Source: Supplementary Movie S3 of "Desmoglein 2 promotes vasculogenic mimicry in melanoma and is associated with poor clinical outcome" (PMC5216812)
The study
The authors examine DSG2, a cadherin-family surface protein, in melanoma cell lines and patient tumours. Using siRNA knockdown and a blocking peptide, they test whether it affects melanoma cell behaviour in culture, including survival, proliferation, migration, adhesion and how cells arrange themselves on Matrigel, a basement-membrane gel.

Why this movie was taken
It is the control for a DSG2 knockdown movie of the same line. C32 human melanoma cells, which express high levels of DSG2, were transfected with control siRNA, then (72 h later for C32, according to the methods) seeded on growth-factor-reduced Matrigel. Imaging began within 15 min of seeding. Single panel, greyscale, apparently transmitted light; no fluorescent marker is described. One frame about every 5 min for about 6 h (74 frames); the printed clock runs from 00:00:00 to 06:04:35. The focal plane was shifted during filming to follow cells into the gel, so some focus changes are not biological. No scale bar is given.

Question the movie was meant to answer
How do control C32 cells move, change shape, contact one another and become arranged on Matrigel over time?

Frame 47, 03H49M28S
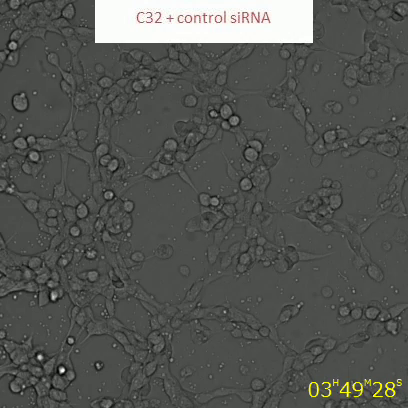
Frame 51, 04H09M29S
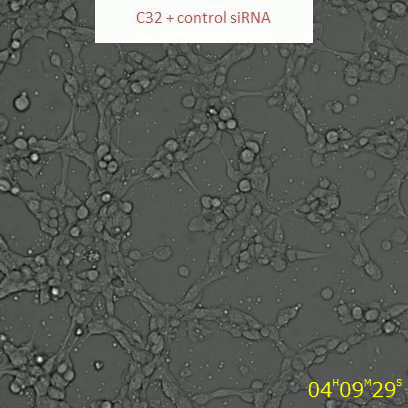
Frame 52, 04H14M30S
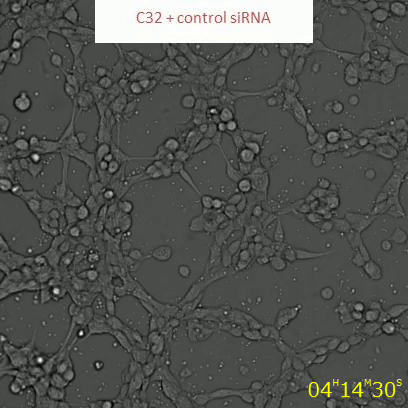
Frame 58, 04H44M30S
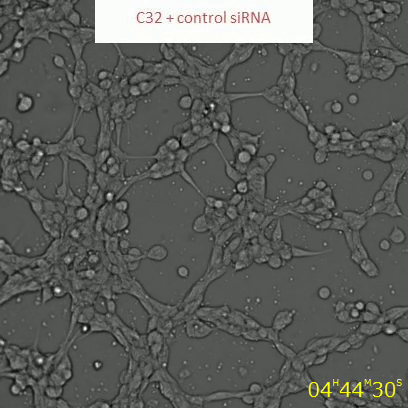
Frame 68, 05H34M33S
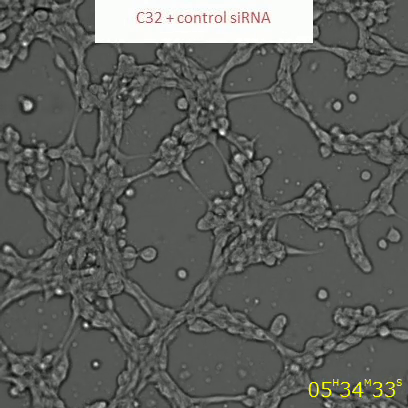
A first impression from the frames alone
Fine intercellular threads may hang above the gel, as a second kind of link. When focus moves up at 03:49 the flat cords fade, yet some fine threads can be followed at the same plane as the rounded cells. Later, as focus drifts, these threads dim while the cords stay clear. This suggests that they are suspended, taut cell–cell processes and not lamellae spread on Matrigel. They could be retraction fibres, long filopodia or tunnelling-nanotube-like bridges; the frames cannot tell. The notes use the dimming only as a reason for caution about retraction, but it may reveal the height of the threads.

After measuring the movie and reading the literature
Hanging threads: focus effect, not measured height
The thin threads between melanoma cell cords are real, but their fading is also shown by the thin end of a cell tip that touches nothing, so it does not reveal their height above the gel, which remains untested.

What this movie cannot settle comes first: it has no z-stack, depth scale or label, so the height of the threads above the gel, and whether they are under tension or open to both cells, is untested.

Control C32 melanoma cells gather into cords on Matrigel, and thin threads cross the gaps. All three that I measured around the central cord stand above an empty-gap null and are about 2 px wide when sharpest. The focus jump at 03:49 is real. The observation therefore stands in part.

The inference about height does not. It assumes that a structure fades when it leaves focus. An unstained cell in transmitted light has least contrast in focus. Frame 47 has about half the contrast of frame 46 but three times the share of fine detail, so the cords fade because they have come close to focus. A simulation with thread and cord in one plane gives the same broad pattern (its optics are assumed, and it predicts a weak sign reversal that I did not see).

The movie has its own control: a tapered spike that never touches a second cell. Between frames 58 and 74 its tip dims from 21.0 to 13.9 while its base brightens from 48.1 to 90.8. T2 behaves alike (thin half 23.8 to 4.6, thick half 49.2 to 68.2), so the pattern holds in 2 of 2 processes measured in both parts. From frame 47 to 52, 3 of 3 threads change like nearby cords.

Some results go the other way. All three threads kept more contrast at the 46-47 jump (0.70-0.83) than the spike tip (0.36). T3 did not dim late by peak-to-flank contrast. One of five thick pieces, the upper-right bridge, dimmed late and was an outlier from 47 to 52. Suspension of a thread is thus not disproved.

Two of three threads begin as tapered cell tips advancing on a neighbour; T1 is hidden by the focus jump. In the C32 knockdown movie two bridges widened, one after tips from two cells met, and the other filled with cell bodies. None of the three control threads had become a cord by the end, so a precursor role is only a suggestion.

The passages and figures read in the source paper do not describe threads. The nearest paper I opened already describes bridges from extending protrusions and asks for labelled z-stacks before calling them hovering. I commit to thin cell processes plus an effect of thickness and focus, at about 0.8, and score the height claim as an artefact.

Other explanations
A. Threads suspended between cord sides. For: straight, join raised bodies, more contrast kept 46->47 than the spike tip. Against: no focal offset from cords in 3 of 3; a free tip fades alike. Not excluded, about 0.25 for at least one thread along part of its length; compatible with the optical explanation of the fading. 
B. Tunnelling nanotubes. For: narrow, cell to cell. Against: T2 has a broad conical base; width is resolution-limited and the scale unstated; continuity and transfer untested. About 0.05. 
C. Retraction fibres left by parting cells. For: T2's span lengthens after contact and it thins. Against: T2 and T3 advance to contact. About 0.10, mainly T1. 
D. Compression or halo artefact making the lines. Against: they persist for over 10 frames above the empty-gap null. Under 0.03.

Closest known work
Nearest: PMC7174938 (opened), a guide to tunnelling nanotubes in cancer cells: bridges form by filopodia-like protrusion or cell dislodgement, not all cell-cell protrusions are nanotubes, and labelled confocal z-stacks are the only rapid proof of hovering. Same: thin bridges formed by an extending process in transmitted-light time-lapse. Differs: other cells, glass, no Matrigel cords. What is left as new: only that such processes are visible in C32 cultures on Matrigel, which is ordinary. 
PMC7226329 (opened): nanotubes 50-1000 nm wide, not touching substrate; here width is unknown. 
PMC8254274 (opened): C32 network assay; nothing on threads in the passages read. 
PMC9600603, PMC7411154 (opened): endothelial Matrigel networks; no hanging threads in the passages read. 
PMC5455910 (not opened, abstract): nanotubes hover freely but can anchor to supports. 
PMC5550517 (not opened, abstract): phase imaging by defocus in brightfield.

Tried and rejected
Sign of contrast as a height gauge: all threads and cords are weakly bright at 47; dark patches and rounded cells give opposite signs, so the gauge responds but cannot rank threads against cords. The 47/52 ratio varies (upper-right bridge 0.29; rounded cells about 0.7-1.0 by a different centre-minus-background measure), so it is not blind, but it has no micrometre scale. Width of the knockdown thread is noisy: dark-edge spacing 4.25-7.5 px at frames 38-60, 10-11 px at 64-68, with a focus change at 59-60. T3 late peak-to-flank dimming: not found. Recoil: no break seen, so not tested.

